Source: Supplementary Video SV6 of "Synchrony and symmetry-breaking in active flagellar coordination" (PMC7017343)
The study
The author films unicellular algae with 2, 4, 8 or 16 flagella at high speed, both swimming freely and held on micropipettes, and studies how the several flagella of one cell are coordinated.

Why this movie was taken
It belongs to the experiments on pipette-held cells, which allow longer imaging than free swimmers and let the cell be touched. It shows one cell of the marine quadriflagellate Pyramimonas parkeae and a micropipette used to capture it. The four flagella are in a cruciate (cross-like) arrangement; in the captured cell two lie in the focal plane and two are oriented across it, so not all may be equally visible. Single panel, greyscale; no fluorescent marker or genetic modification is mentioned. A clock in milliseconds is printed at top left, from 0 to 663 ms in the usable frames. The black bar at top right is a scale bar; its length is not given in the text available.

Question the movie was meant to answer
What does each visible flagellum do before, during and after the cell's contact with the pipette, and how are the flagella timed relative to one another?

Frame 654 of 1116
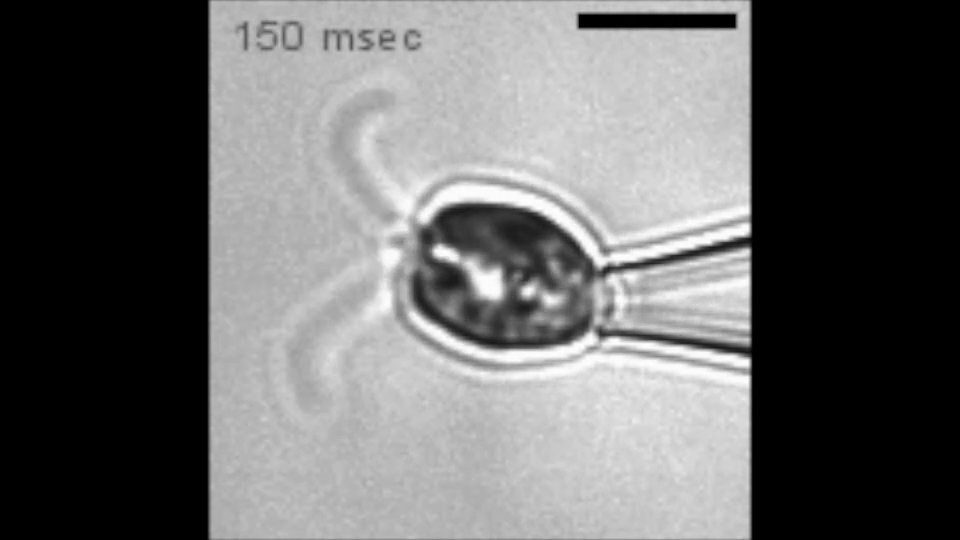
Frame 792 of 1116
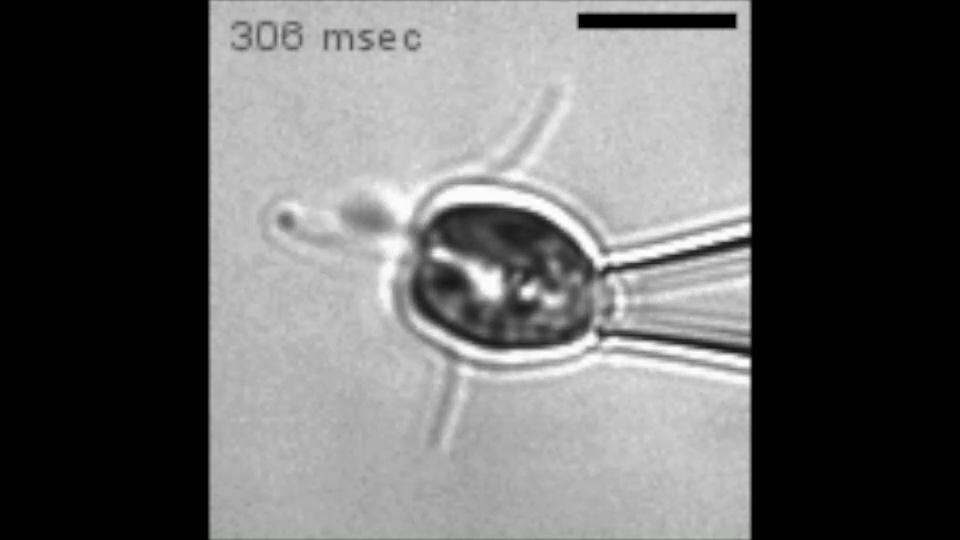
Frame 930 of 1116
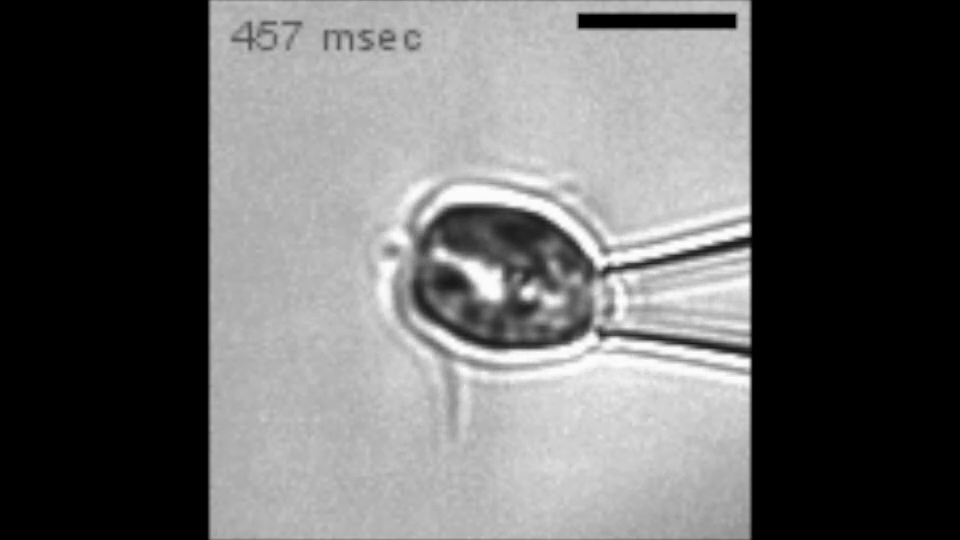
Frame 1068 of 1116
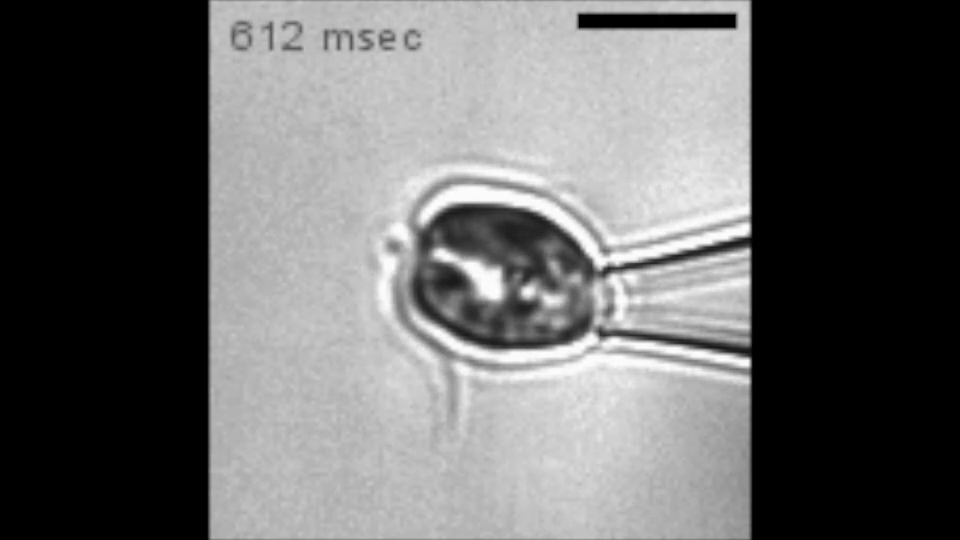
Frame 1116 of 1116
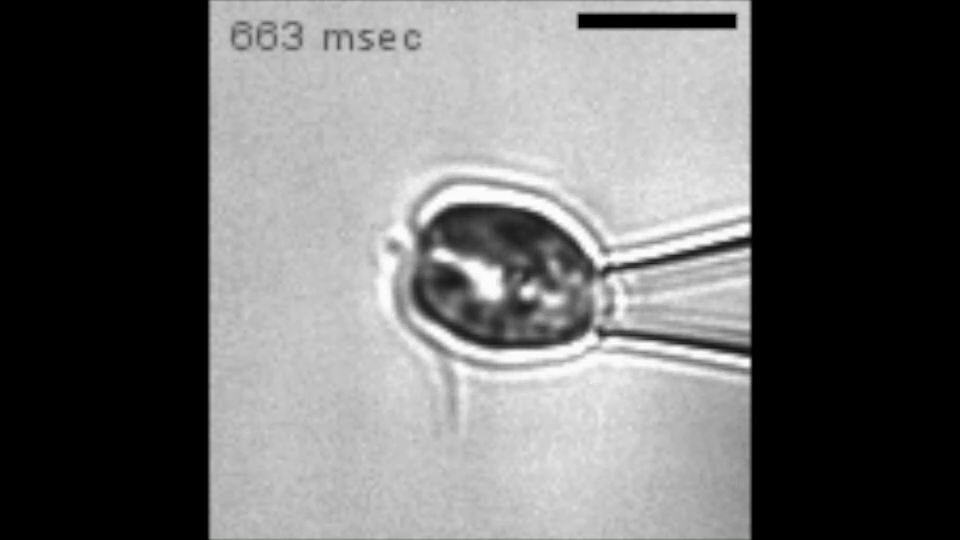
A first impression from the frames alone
Flagella of one cell switch off one at a time over about 140 ms. Seen: the lower-flank flagellum makes its last sizable sweep near 337 ms. The crossing pair last reaches forward at 392-394 ms and has stopped by about 401 ms. The upper-flank flagellum strokes alone about four more times and stops near 477 ms, while the pipette hold looks unchanged. Known: the basal bodies of such algae are linked by fibres, which are thought to time the beats. Inference: coupling can set timing without forcing shared activity, so the on/off decision is probably made per flagellum, or per opposite pair, and not by one cell-wide switch.

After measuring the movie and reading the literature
One alga's flagella stop one after another
In one stop of one pipette-held four-flagellum alga, the visible flagella quit at clearly different moments over about 140 milliseconds, a behaviour the source paper already states and plots.

What could not be tested comes first: the movie has one stop of one cell, one view and no signalling readout, and the two crossing flagella cannot be timed apart. It says nothing direct about mechanism.

What is seen (1 of 1 stop): a Pyramimonas parkeae cell held on a pipette stops beating with no visible change in the hold, and its flagella do not stop together. I viewed the event frame by frame and measured regional motion with controls, kymographs, stroke times, and drift and frame integrity.

The lower flagellum goes first. Its sweep shrinks from about 255 ms, its last large stroke peaks at 337 ms, and two weak swings follow at 361 and 379 ms. The pair crossing the focal plane last reaches forward at 391-394 ms and is withdrawn by about 401 ms. The upper flagellum strokes alone four times (407, 427, 445, 469 ms), its interval lengthening from about 16-17 to 24 ms, and is still after 476 ms. Drift is at most 0.4 px and no frames repeat. The first reader's times hold, except that 337 ms is the last large stroke rather than a hard stop. Against a sharp end: small shaft jitter persists after every flagellum has stopped, and a test of whether it is passively driven was inconclusive.

The paper already reports this. Its text says deactivation need not be simultaneous, the Fig. 4 legend says the same, and Fig. 4d plots the same order, f1, f2, f3. A paper on an eight-flagellate relative says runs end 'by sequentially deactivating subsets of flagella'. The idea of control per flagellum is also the author's.

The interpretation is partly supported. Flagella of one cell can be in different states at once. But one shared, fading signal read through different thresholds would look the same, and two of five bouts in Fig. 4a end within about 30-45 ms. The order f1, f2, f3 holds in three of those five bouts, so it is not fixed.

One mismatch is unresolved: the crossing pair ends about 77 ms before the upper flagellum in the movie but about 31 ms before it in Fig. 4d, and no bout in Fig. 4a shows 77 ms. Either the clip is not a plotted bout, or the plotted f2 trace includes the upper flagellum. 

None of three other movies contains a stop. The observation is real and already published; interest is low.

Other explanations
1. One graded cell-wide stop signal read through different thresholds. For: lower sweep shrinks and upper interval lengthens before stopping; 2 of 5 bouts in Fig. 4a end nearly together. Against: nothing in the movie. Not excluded; about 45%, and compatible with sequential stopping.
2. Lower flagellum still beating out of focus. For: single view. Against: shaft visible; range falls from 40 to 7-9 px; beat-band amplitude falls from 12.6 px (62 Hz) to 2.1 px, at the 30 Hz edge of the search band. About 3%. The orthogonal-view test cannot be run.
3. Late lower swings are passive, driven by neighbours. The paper describes this for P. tychotreta. Test run: while only the upper flagellum beats, amplitude is 2.1 px, against 0.9-1.0 px after all stop, but the peak is not at the upper beat frequency (about 50-55 Hz). Inconclusive; order unchanged.
4. Damage or pipette pressure. Against: drift at most 0.4 px; activity reversible over five bouts in Fig. 4a. About 5%.
5. Splice, duplicate frames or drift. Against: checks. About 1%.

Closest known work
PMC7017343 (source, opened): nearest; same species, same supplementary video, same conclusion, sequence plotted. PMC7616082 (opened): octoflagellate P. octopus; 'Runs decelerate to full stop by sequentially deactivating subsets of flagella'; same behaviour, differs in species, flagellum number and free swimming. Left as new: only the beat-by-beat times of this one event. PMC9683786, PMC3973360 and PMC11098555: seen in search only, not opened, so no claim is made from them.

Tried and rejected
Out-of-focus beating of the lower flagellum (rejected). Drift or splices (rejected). Late forward-box peaks as crossing-pair strokes (rejected). Residual shaft motion as proof of passive drive (inconclusive). Exact match of the movie to Fig. 4d (f1 and f3 agree in count, f2 end does not). A strictly fixed stopping order (against: 2 of 5 bouts). Anterior-dot centroid in a check is contaminated by the upper flagellum before about 445 ms and was not used.

